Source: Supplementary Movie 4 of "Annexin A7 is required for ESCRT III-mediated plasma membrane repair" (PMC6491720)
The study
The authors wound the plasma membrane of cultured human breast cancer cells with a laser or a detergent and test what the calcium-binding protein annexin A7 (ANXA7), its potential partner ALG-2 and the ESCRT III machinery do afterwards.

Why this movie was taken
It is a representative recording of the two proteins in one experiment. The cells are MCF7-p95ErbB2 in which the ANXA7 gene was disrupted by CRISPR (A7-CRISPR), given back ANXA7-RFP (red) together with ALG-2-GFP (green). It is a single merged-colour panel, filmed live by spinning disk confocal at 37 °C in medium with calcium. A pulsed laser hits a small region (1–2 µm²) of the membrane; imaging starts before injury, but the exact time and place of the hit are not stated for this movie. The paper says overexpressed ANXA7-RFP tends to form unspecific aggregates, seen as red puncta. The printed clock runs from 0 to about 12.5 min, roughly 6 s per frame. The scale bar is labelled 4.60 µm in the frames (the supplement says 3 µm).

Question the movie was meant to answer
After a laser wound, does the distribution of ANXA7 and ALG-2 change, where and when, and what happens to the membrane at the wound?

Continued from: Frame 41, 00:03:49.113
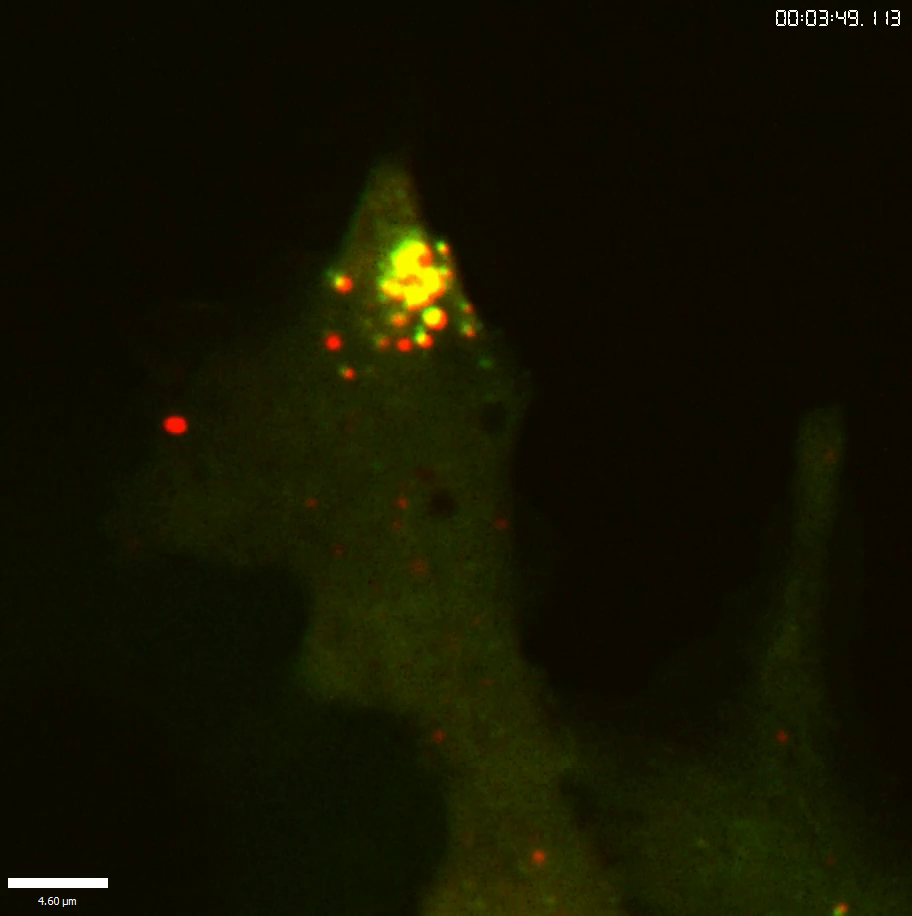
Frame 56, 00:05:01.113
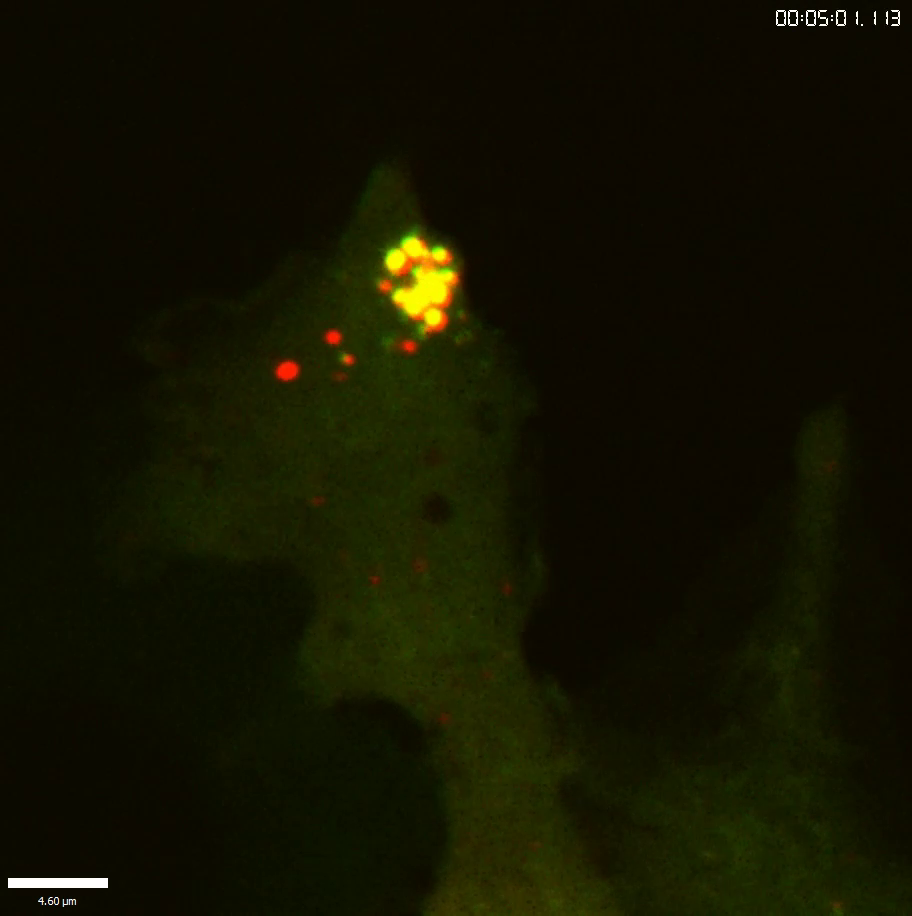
Membrane rich in ANXA7 and ALG-2 at the lamella tip is resolving into a tight cluster of rounded bodies. A central gap poorer in both proteins opens from about 241 s inside a lumpy, merged ring, and by 301 s bodies up to roughly 1 µm across stand out around it. My earlier idea of one folding membrane now looks less likely than vesicles or buds packed together, though protein-rich condensates or clumps are also possible. ESCRT-III could separate such buds, but it is not labelled here, and none visibly leaves the cell.

Most satellite puncta shrink or fade, so the response, and probably raised calcium, is confined still more tightly to the cluster. Several near both lamella edges lose ANXA7 while weak ALG-2 lingers, opposite to the release order seen earlier, so that order is not general.

A large ANXA7 aggregate moves about 5 µm toward the cluster, probably by transport or cytoplasmic flow. It gains no ALG-2, so arrival alone would not show recruitment to repair. The neighbour's thin lamella keeps widening, so its protrusion continues while the cluster is still fully loaded.

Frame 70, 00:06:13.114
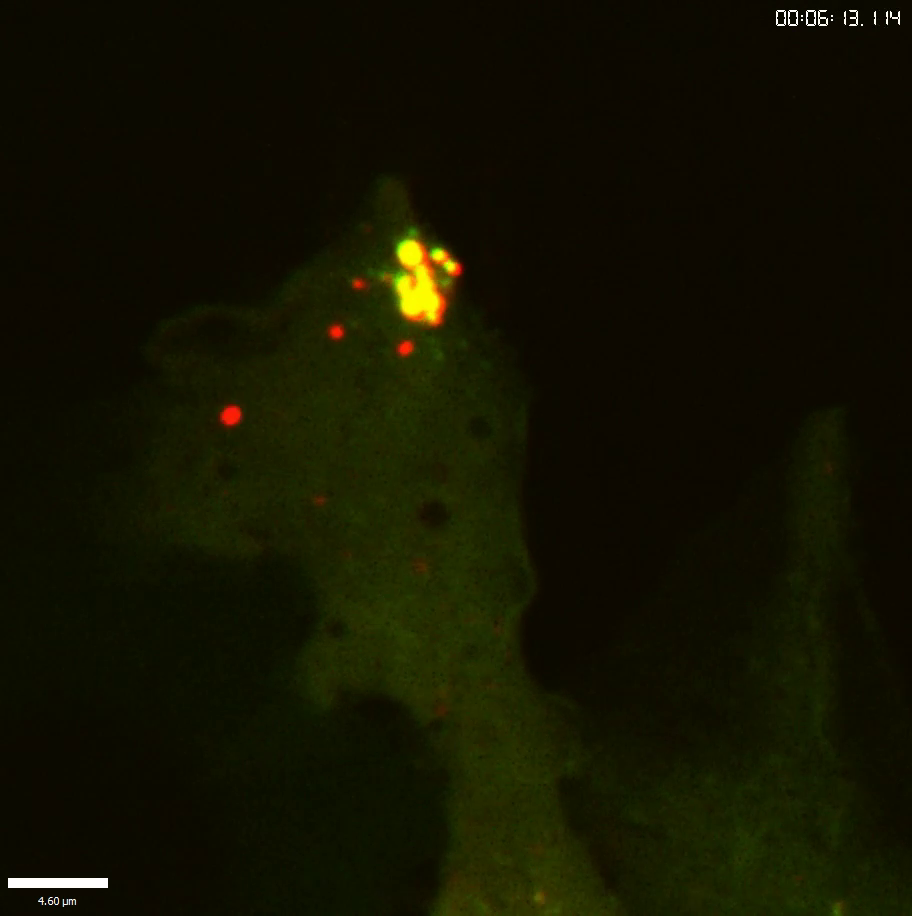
The cluster at the lamella tip is condensing, so the damaged membrane, if this is the wound, is probably being gathered into a more compact plug. Its ring of rounded bodies closes up: two of the tip-side bodies approach and become one between 301 and 337 s, while those around the central gap draw into a single mass that carries both ANXA7 and ALG-2. Fusion, tighter packing, or loss of a body from the focal plane would all look alike, especially with saturated signal.

Two small bodies on the outer side draw together, from about 1.2 µm between centres near 319 s to 0.5 µm at 361 s, as a gap opens between them and the mass. This pair now lies right at the cell edge, making it a shedding candidate, but it does not visibly detach.

ALG-2 remains concentrated here while most of the lamella is diffuse, consistent with lingering local calcium, though trapped protein could persist after sealing. The large ANXA7 aggregate reverses, moving nearly 4 µm away in the last 12 s, so its earlier approach was probably ordinary transport rather than recruitment. At the lamella's far margin a curled rim is folding over a pocket poor in both proteins, probably an actin-driven ruffle.

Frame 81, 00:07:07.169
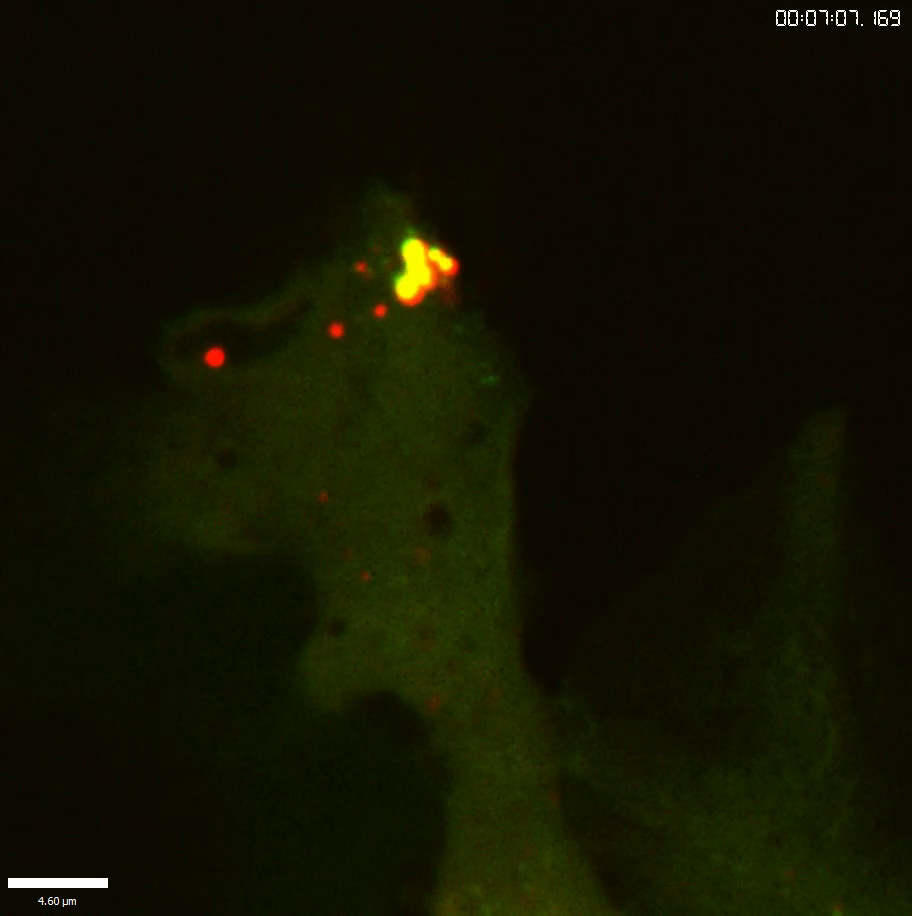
The cluster at the lamella tip keeps condensing, as if the membrane there were being drawn into a smaller, rounder plug. Its length falls from nearly 4 µm to about 3 µm. The two lobes on its stalkward side become one by about 409 s, and this rounded body then draws up toward the tip-side body, leaving a dumbbell rich in ANXA7 and ALG-2. Fusion, annexin-mediated clustering or actomyosin contraction could do this; loss of material from focus could also shrink it, and saturated signal hides internal boundaries.

The two small outer bodies do not separate further. Their gap to the mass narrows, weakening my shedding reading. A faint haze beside them, there since about 373 s, is almost purely ANXA7 by 415 s, possibly loosened membrane or out-of-focus material, but its release is not shown.

Weak satellites beside the cluster fade, consistent with local calcium falling, while retained ALG-2 shows that compaction does not require its release. Aggregates still wander in both directions without gaining ALG-2. At the far margin the curled rim now encloses an elongated pocket roughly 6 µm long, which could become a macropinosome or stay a gap under a ruffle.

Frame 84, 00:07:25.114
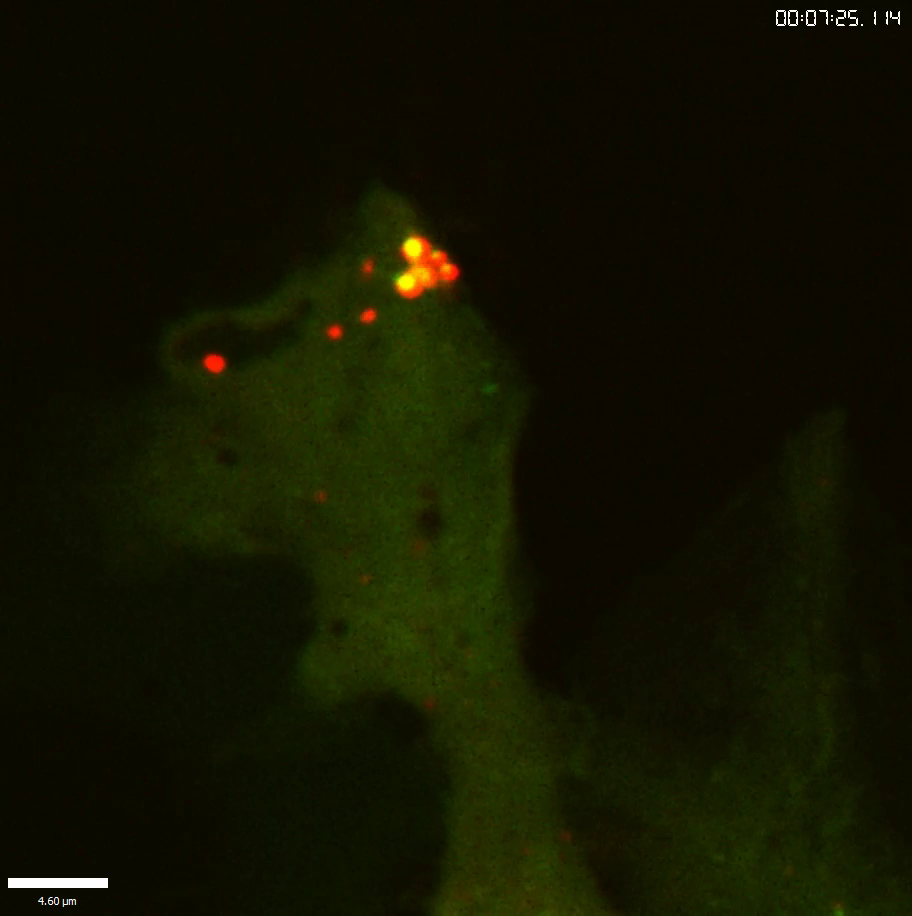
ALG-2 suddenly lets go of the cluster at the lamella tip while most ANXA7 stays, so local calcium has probably dropped. That would follow if a wound here has just sealed, but in another human line dye entry is blocked much earlier, as ANXA7 arrives (PMC13374510), so this moment may mark the end of a later repair step instead. The two outer bodies begin losing ALG-2 by 439 s. By 445 s they and the middle of the mass are mainly ANXA7, with ALG-2 still concentrated in two bodies, one tip-side and one stalkward. Bleaching or defocus is unlikely, because ANXA7 remains bright and diffuse ALG-2 in the lamella rises slightly, perhaps as released protein spreads. The neighbour's process showed the same order, consistent with ALG-2 needing more calcium than ANXA7 to stay bound; disassembly of an ESCRT complex could also free ALG-2. The two holdouts may simply have been more heavily loaded.

With less ALG-2 signal, at least five rounded bodies are distinguishable, so some of the merging I described earlier was probably close packing hidden by saturation rather than fusion. None has visibly detached.

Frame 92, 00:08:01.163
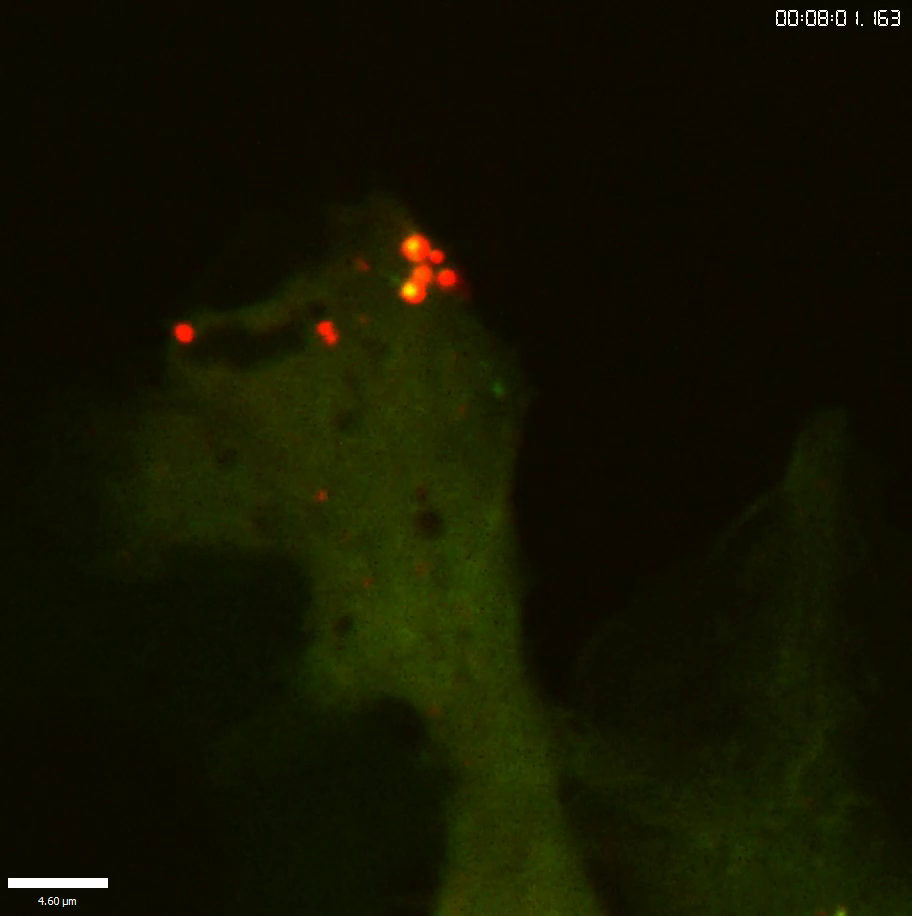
The two holdout bodies at the lamella tip now release ALG-2 as well, so calcium around the whole cluster has probably fallen toward rest. Their ALG-2 drops most by about 457–463 s, then declines slowly to small off-centre remnants, while the two outer bodies become almost purely ANXA7. This supports the idea that the holdouts were just more heavily loaded. ANXA7 also begins to leave, but far more slowly: the cluster loses only about a sixth of its ANXA7 signal while ALG-2 loses about 70%, and diffuse ANXA7 in the lamella rises, as if it were returning to the cytosol. No dye reports sealing, so that remains an inference.

The cluster loosens as ALG-2 leaves: the stalkward body shifts roughly 0.4 µm away and gaps open around the outer bodies, so my picture of a steadily tightening plug no longer holds. ALG-2 may have helped cross-link them, although weaker glow also exposes gaps. ANXA7 fills these bodies rather than outlining them, favouring dense protein–membrane clumps or condensates over empty vesicles, saturation permitting.

From about 463 s an ANXA7-only haze reaches roughly half a micrometre beyond the cell edge beside the outer bodies. It could be loosened membrane starting to shed or out-of-focus material, and nothing clearly detaches. Two wandering aggregates come into contact without gaining ALG-2.

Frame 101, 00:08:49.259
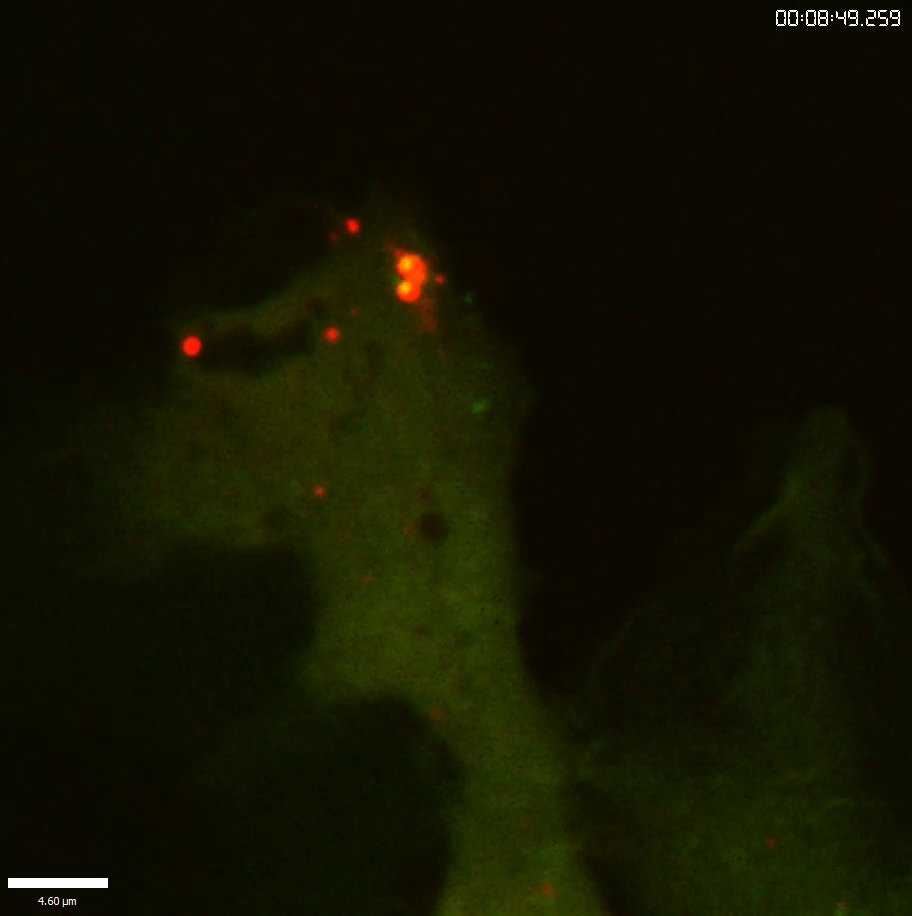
The ANXA7-rich bodies at the lamella tip pull together again even though ALG-2 is already low there. Between 481 and 511 s the tip-side body closes on the stalkward one, bringing their centres from about 2 to 1.2 µm apart, with the middle body squeezed between them; the compact form lasts through 529 s. This weakens my idea that ALG-2 cross-links the cluster. ANXA7 bridging or cortical pulling could do it, though a change in height could also shorten it. Small ALG-2 remnants persist but dim slightly, with no second loading, as expected if calcium stays low. ANXA7 keeps leaving too, with about a third of the cluster's remaining signal lost in this interval, while the diffuse pool does not fall, so bleaching is not the reason.

One small outer body merges with or hides behind the tip-side body. The other shrinks steadily while diffuse ANXA7 spreads along its stalkward side, perhaps as it loosens or leaves focus. That haze ends up over the lamella, so it gives no evidence of outward shedding.

The touching aggregates separate within 6 s, and one travels past the cluster to the lamella's margin without gaining ALG-2.

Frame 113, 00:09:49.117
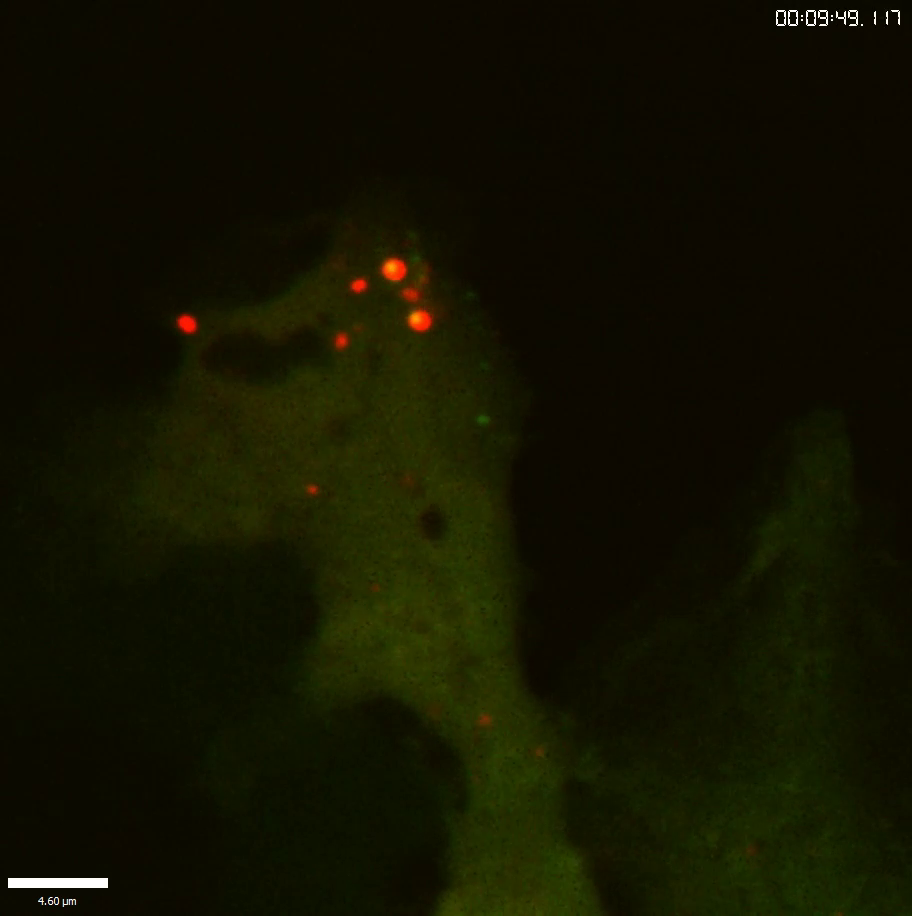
The ANXA7-rich cluster at the lamella tip comes apart into separate, mobile bodies, so it no longer acts like a plug fixed to one spot of membrane. The two largest move apart gradually, from about 1.1 to 2.6 µm between centres, most clearly after 565 s. The middle body shrinks to a dim remnant between them, by losing ANXA7, passing material to its neighbours or leaving focus. The last small outer body fades out by about 559 s without being seen to leave the cell, and a faint curved trace of both proteins becomes visible on the outer side of the tip-side body, where the patch was.

Both main bodies become smooth and round, about 1 µm across, which fits droplet-like ANXA7 assemblies or filled vesicles released from mutual tethering; purified ANXA7 can form spherical condensates (PMC10634317). They drift within the lamella, the stalkward one about 1.5 µm, which favours retention over shedding. Their ALG-2 remnants weaken further and sit on the same side of each body, so the off-centre position may be an optical offset. No new ALG-2 patch forms where they separated, consistent with continued low calcium and a stable membrane. A wandering aggregate arrives alongside, again without ALG-2.

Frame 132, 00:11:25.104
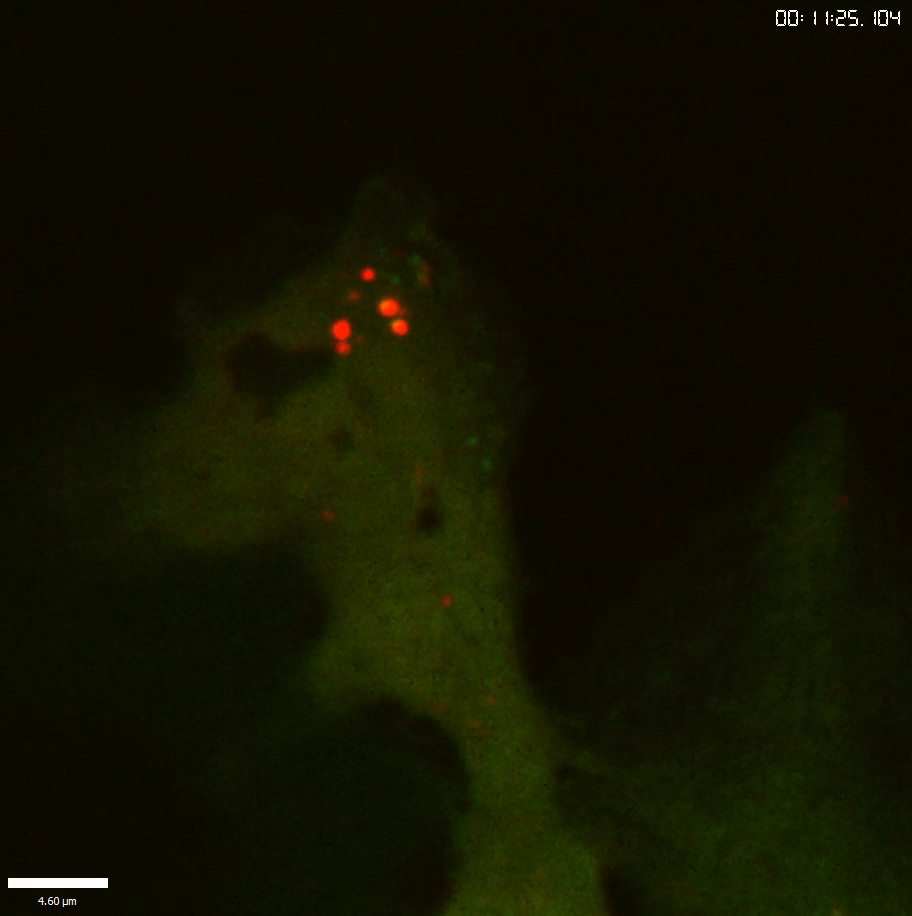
The ANXA7-rich bodies are now being carried inward from the lamella tip, as would follow if they had come free of the repaired membrane. The tip-side body moves nearly 2 µm stalkward, mostly after 637 s, while the faint curved trace of ANXA7 with weak ALG-2 stays at the former patch, perhaps residual repair membrane. Actin flow or motor transport could carry the bodies. Their centres close from 2.6 to about 1 µm, yet they stay distinct, which weakens my droplet idea and favours solid clumps or membrane-bounded bodies. Both dim in ANXA7 and their ALG-2 remnants fade, suggesting slow unloading, although bleaching or focus could contribute.

Only weak ALG-2 specks remain near the tip, with no new focal patch, consistent with calcium staying low.

An ANXA7 aggregate leaves the lamella's far margin and travels about 7 µm to a smaller one, again without gaining ALG-2. A blurred ANXA7-only object drifts past outside the lamella from 613 to 631 s. It first appears already clear of the cell, beyond the tip, and has no traceable origin, so it does not show shedding.

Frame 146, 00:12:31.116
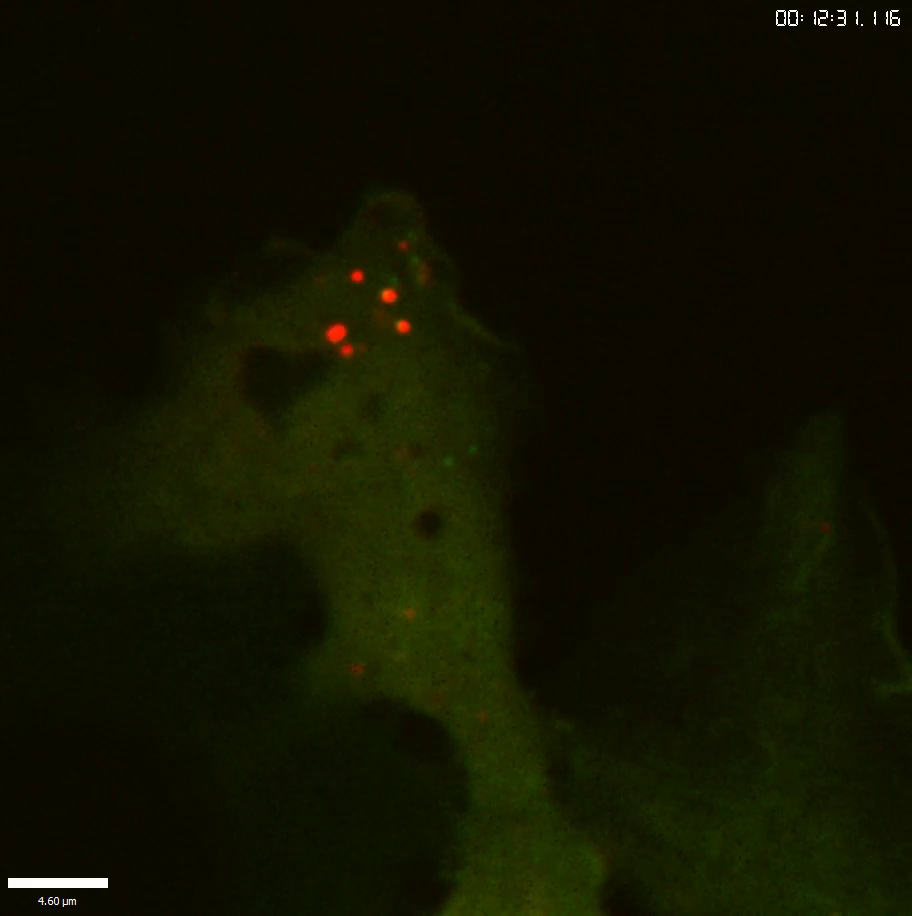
The cell stays in a post-repair-like state, with ANXA7-rich bodies loose in the lamella and no new ALG-2 recruitment, so calcium is probably low and any wound still sealed. The inward transport I described does not continue: the tip-side body moves about 0.6 µm back toward the tip, and the two centres separate from about 1 to 1.6 µm. Both bodies shrink further but keep weak ALG-2 remnants, consistent with slow unloading or defocus.

A small ANXA7 punctum beside the tip-side body appears to move toward the former patch after 715 s, ending near the residual trace without gaining ALG-2. It could be a fragment or a passing aggregate.

The lamella's tip draws back slightly and a thin fold rises along the edge facing the neighbour, probably an actin-driven ruffle. The neighbour, which has carried similar folds on its spread lamella for minutes, still shows one at its far edge, so this need not be wound-specific. Nothing is seen detaching from the cell, so the movie supports recruitment and clustering but does not demonstrate shedding.

